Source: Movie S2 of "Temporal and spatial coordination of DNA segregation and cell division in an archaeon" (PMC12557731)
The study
The authors use live imaging, immunofluorescence, genetic perturbation and computer simulation to ask how the archaeon Sulfolobus acidocaldarius, which lacks CDK/cyclins, handles its DNA and its division as it goes through the cell cycle.

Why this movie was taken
It is one of two wildtype examples (strain DSM639, no perturbation) in the basic description of dividing cells. Cells are held under a semisolid Gelrite pad and imaged alive at 75 °C on a heated spinning disc microscope. Grey is the membrane (CellMask Deep Red); cyan is DNA (SYBR Safe). It is a single panel, a small crop around one cell of interest, with parts of neighbouring cells at the edges. The paper gives 15 s between images; no clock is printed, and the paper does not state a scale for this movie. Movies S1 and S2 share the same caption, so they are told apart only by file number.

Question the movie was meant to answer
How do the position, shape, compactness and movement of the DNA change over time in a wildtype cell, and how do these changes relate in time and space to changes in the cell outline?

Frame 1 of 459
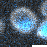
The cell is a single, undivided *Sulfolobus acidocaldarius*, a thermoacidophilic archaeon kept near its growth temperature. Its lipid membrane, marked by CellMask, lies beneath a protein S-layer. Its circular chromosomes, marked by SYBR Safe, have no nuclear envelope around them and are packaged by small DNA-binding proteins such as Alba and Cren7 and by coalescin, an SMC-like protein.

From other work, the cell replicates its DNA after a short G1 and then spends most of its cycle in G2 with two chromosome copies. It divides using ESCRT-III: a CdvB ring forms at mid-cell, the proteasome removes CdvB, and the CdvB1/B2 polymers constrict with help from the ATPase Vps4. There are no CDKs or cyclins, and no microtubule spindle is known. The open question is how DNA separation and compaction are timed against constriction, which about 115 minutes of imaging can address.

At present the outline is a smooth oval without a furrow. The DNA forms one broad, loose mass against one side, leaving much of the opposite half poor in signal, and no two separate nucleoids can be made out. This fits interphase, probably G2, but one frame cannot fix the stage or show whether the DNA moves. The neighbour's stronger DNA signal may reflect content, compaction, dye uptake or focus.

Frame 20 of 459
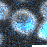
The cell is still in interphase, and its DNA stays off-centre: over nearly five minutes the nucleoid keeps to the same side, and the opposite part of the cytoplasm stays poor in SYBR Safe signal. A polymer wandering freely through so small a cell would be expected to sample more of that space, so something probably holds it there, perhaps attachment to the membrane or exclusion from a region crowded with other material. The movie cannot tell these apart.

Within that territory the DNA is loose and keeps changing form, now lying as a broad crescent along the envelope with two somewhat brighter parts. These are not evidence of segregation: they are joined by signal and were not distinct a minute earlier. The membrane shows no furrow, so neither separation nor constriction has visibly begun. A neighbour has shifted closer as a whole cell, probably passive movement under the pad, without visibly relocating this cell's DNA.

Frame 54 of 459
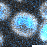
The nucleoid has abruptly changed sides. For about seven minutes the DNA stayed against its original stretch of envelope, spreading and shifting along it. Then, within roughly the last 90 seconds, it left that side and now lies across the middle and opposite half, leaving its former territory poor in SYBR Safe signal. The slow phase followed by a quick move suggests release from a confined position rather than steady drift. This weakens my earlier idea of a lasting hold: any membrane attachment or crowding barrier must be reversible.

The membrane outline stays smooth and unfurrowed, so constriction is not driving the move. However, a nearly round cell could roll under the pad and carry fixed DNA with it, and the unmarked membrane cannot rule this out. The DNA is still loose, and its two brighter regions are joined by signal, so I read this as repositioning in interphase, probably G2, rather than segregation.

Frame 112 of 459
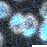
The cell has moved into division, and its DNA separates before its membrane furrows. Within about two minutes of the last note the single mass parts into two loose masses against opposite sides of a still-round cell, leaving a DNA-poor centre, and they stay so for about six minutes more. Constriction therefore cannot have driven this first separation, and rolling alone would not split one mass in two. The jump across the cell came only about two minutes before the split, so it may have been an early step of segregation, though it could also be ordinary mobility.

About nine to ten minutes after the last note a shallow dimple appears in the envelope between the masses, and both nucleoids begin to tighten at nearly the same time, shrinking by roughly a tenth in radius; neither change clearly leads. Over the next four to five minutes the furrow bites into both sides, faster at the end. The nucleoids meanwhile swing: the line joining them turns by some 30 degrees, so they now lie toward opposite edges of lobes that are still joined. From other work, compaction coincides with the onset of furrowing (PMC7372223), and loss of CdvB releases CdvB1/B2 constriction; a shared trigger is possible, but neither protein is labelled here.

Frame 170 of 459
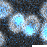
The cell finishes shaping two daughters, fast at first and then with a long hold. Within about two and a half minutes of the last note the furrow reaches its full depth, leaving two oval bodies, as expected if CdvB1/B2 constriction is narrowing the bridge. They meet along a broad contact, roughly half a daughter's width or more, rather than at a point, so they probably press flat against each other or overlap slightly in depth. Over the remaining twelve minutes this contact hardly changes. Scission is probably complete, but touching membranes could hide a thin bridge, and the pad may simply keep separated cells side by side.

Each daughter keeps one nucleoid, with no obvious DNA trapped in the furrow, so early separation cleared the division plane before it closed. The DNA does not spread into its new cell: both nucleoids stay off-centre at about the size they had when constriction ended, leaving much of each cytoplasm poor in SYBR Safe signal. One slides about 30 degrees round its cell toward the contact, mostly in the first six minutes, while its sister stays against the envelope at right angles to the contact. Nothing yet shows the DNA decompacting as the daughters enter G1.

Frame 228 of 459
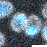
Nearly half an hour after furrowing, the daughters hold their DNA in much the same shape and place as when constriction ended. Over these 14 or so minutes one nucleoid keeps its position on the side of its cell nearer the contact. Its sister remains a cap along the envelope, drifting slightly away from the contact and back. Neither nucleoid grows, and their SYBR Safe signal falls only by about a tenth or less, which bleaching could explain. Decompaction on entry into G1 is therefore not visible here, although it could be too mild to resolve in cells this small.

One nucleoid looks paler and less bounded at the end, but it was bright and well bounded only a minute and a half before. That is too quick to read as repackaging of a chromosome, so focus or noise is more likely, and it gives no good sign that the sisters are out of step. Both nucleoids keep to their side, and the capped daughter's opposite half remains poor in SYBR Safe signal, so off-centre placement may be a normal interphase state, as in the mother. The daughters remain pressed together without visible change at their contact, so scission is still unproven.

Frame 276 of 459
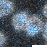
The daughters are holding their DNA in an off-centre state some 40 minutes after furrowing, with no new division step. Over these 12 minutes one nucleoid keeps to its cap of envelope. Its sister wanders more, edging another 15 degrees or so toward the contact over the first several minutes and then lying nearer its cell's middle again. That fits a nucleoid confined to a territory but still mobile within it, although slight rolling of a round cell could do the same.

Both nucleoids keep about the same size relative to their cells while their signal declines slowly, so gradual decompaction into G1 is possible but not shown. The sudden fading in roughly the last minute is not DNA loosening: both daughters, their neighbours and their membranes blur along with it, pointing to lost focus. The daughters stay pressed together, their cytoplasm still DNA-poor away from each nucleoid, and scission is still unresolved.

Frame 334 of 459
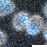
The daughters are still in interphase nearly an hour after furrowing, each keeping its DNA in one part of the cell rather than dispersing it. Over these 14 or so minutes the more mobile nucleoid settles on the side facing its sister and, in the last few minutes, gathers most strongly toward the contact, leaving the far half of its cytoplasm poor in SYBR Safe signal. Its sister's DNA holds its cap of envelope throughout, moving only slightly toward the contact. The capped nucleoid looks dim at the very end but was bright 15 seconds earlier, so this is not a cell-cycle step.

The membranes sharpen within minutes, unsteadily at first, supporting lost focus as the main cause of the earlier fading. The DNA signal returns only to roughly 80 to 90% of its former level, so bleaching or a lasting focus shift probably adds to it. The nucleoids are no larger than before, so the paler look is not evidence of decompaction. Asymmetric placement therefore persists, perhaps through reversible envelope contacts or crowding; from other work, the segregation protein SegB forms foci biased toward the cell periphery (PMC12284271). Neither daughter furrows or separates its DNA again, and their steady contact leaves scission unproven.

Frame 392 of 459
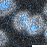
The daughters remain in interphase about 70 minutes after furrowing, with their DNA still off-centre and no new cell-cycle step visible. The capped nucleoid now moves: it stays as close to the envelope as before but slides round it by about 20 degrees toward its sister. The other nucleoid shifts a little away from the contact, then returns to the contact side. By the end the two nucleoids lie nearer each other, on either side of the contact, than at any time since division. This could be chromatin creeping along the envelope or the daughters rolling slightly against each other under the pad; the outlines cannot separate the two. Either way, the cap's position is not permanently fixed.

At the end both nucleoids look paler and less bounded. Membranes and neighbours soften too, so focus, with slow bleaching, explains this without decompaction, and neither nucleoid has grown. Neither daughter furrows or forms two DNA masses, as expected if, as known from other work, a long G2 must precede the next division. Their contact is unchanged, so scission stays unproven.

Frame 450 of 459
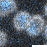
The daughters stay in interphase about 85 minutes after furrowing, and their DNA still does not mix evenly through either cell. Both nucleoids look better defined 15 seconds after the last note, too fast for a change in packing, so that paling was mostly focus or noise. Over these 14 or so minutes the capped nucleoid keeps close to the envelope and slips part of the way back from the contact, leaving the opposite half poor in SYBR Safe signal. Its sister shifts repeatedly between the contact side and its cell's middle, so repositioning is reversible in both daughters.

At the end both look paler, and the more mobile one seems to cover more of its cell, but similar fading has reversed before, so I would not call this a new state. Both nucleoids have faded a good deal since division without becoming larger relative to their cells, so the fading mainly reports lost signal rather than loosened DNA. Persistent off-centre placement may depend on crowding or transient envelope contacts. Neither daughter separates its DNA or furrows again, and their unchanged contact leaves scission unproven.

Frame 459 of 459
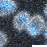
The movie ends with both daughters in interphase, without visible progress toward another division over this last two and a quarter minutes. Both nucleoids regain definition within 15 seconds of the last note. That is too brief to need a change in DNA packing, so the paling was probably focus or noise. The capped nucleoid keeps to its stretch of envelope, while its sister lies on the contact side and then reaches back toward its cell's middle, a move within its usual range.

Across the whole movie, the order is DNA separation in a still-round cell, about seven minutes of waiting, then furrowing and compaction starting almost together, and finally a long interphase in which the daughters' DNA stays off-centre. The nucleoids fade during that interphase without visibly spreading, so a return to looser packing is not shown. Separation does not need constriction to push the DNA apart, and clearing mid-cell first probably protects the chromosomes from the closing ESCRT-III ring. What moves and compacts the DNA is not shown, and the daughters' unchanged contact leaves scission unproven.

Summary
*Sulfolobus acidocaldarius* divides without a known microtubule spindle, so it must move its sister chromosomes apart and clear mid-cell before the ESCRT-III ring closes (the ring is known from other work and unlabelled here). For about 12 minutes the round mother cell held its DNA as one off-centre mass. At about 12 minutes the DNA jumped across the cell in less than a minute. Between about 14 and 15.5 minutes it split into two loose masses against opposite sides of a still-unfurrowed cell. About seven minutes later, at 22 to 24 minutes, a shallow furrow appeared and both nucleoids began to tighten. The furrow deepened fastest after 26 minutes, and by about 30 minutes there were two oval daughters with one nucleoid each, meeting along a broad contact. Over roughly the next 85 minutes the nucleoids shifted position and faded but did not visibly spread; they stayed off-centre, and neither daughter divided again. The daughters remained pressed together, so the movie does not prove scission.

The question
The movie answers it partly. The order is clear for this cell: DNA separates in a round cell (frames 57–63), then the outline furrows (from about frames 89–95) and the nucleoids tighten (from about frames 93–97), too close together to say which starts first. This matches earlier live imaging, in which partial separation preceded furrowing and compaction came with its onset (PMC7372223). Frame 112 shows two tight nucleoids in lobes that are still joined. Three things remain unclear: whether compaction or furrowing starts first, whether the jump before frame 54 was early segregation, ordinary mobility or cell rolling, and whether the daughters' DNA decompacts. Their nucleoids lose about a third of their brightness without growing, and bleaching and focus contribute, but strong early signal is clipped in the display, so mild loosening could be missed. In the companion wildtype cell of Movie S1 the daughter's nucleoid does broaden after division. One cell cannot give the usual timing.

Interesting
1. The sister nucleoids swing during constriction. They separate nearly along the future long axis, but between about frames 89 and 112 the line joining them turns by some 30 degrees, leaving them near opposite edges of the two lobes. The two halves may twist or roll as the ring closes, or the DNA may slide along the envelope. Confidence is fairly high for the swing and low for its cause. Three-dimensional imaging of many cells with labelled CdvB could test it.

2. DNA occupies only part of each daughter to the end (frames 228, 392 and 459), as it does in Movie S1. Confidence is fairly high for the placement and low for its cause; peripheral SegB foci have been taken to hint at membrane tethers (PMC12284271). Tracking a labelled locus and a cytoplasmic marker could separate membrane attachment from crowding.

3. The nucleoids reposition after division: one moves toward the contact soon after division, and the capped one slides the same way round its envelope much later, about frames 330–393, so the sisters come to lie closer together before partly parting again. Confidence is moderate, since rolling under the pad could contribute. A fixed envelope mark imaged in z-stacks could tell rolling from DNA movement.

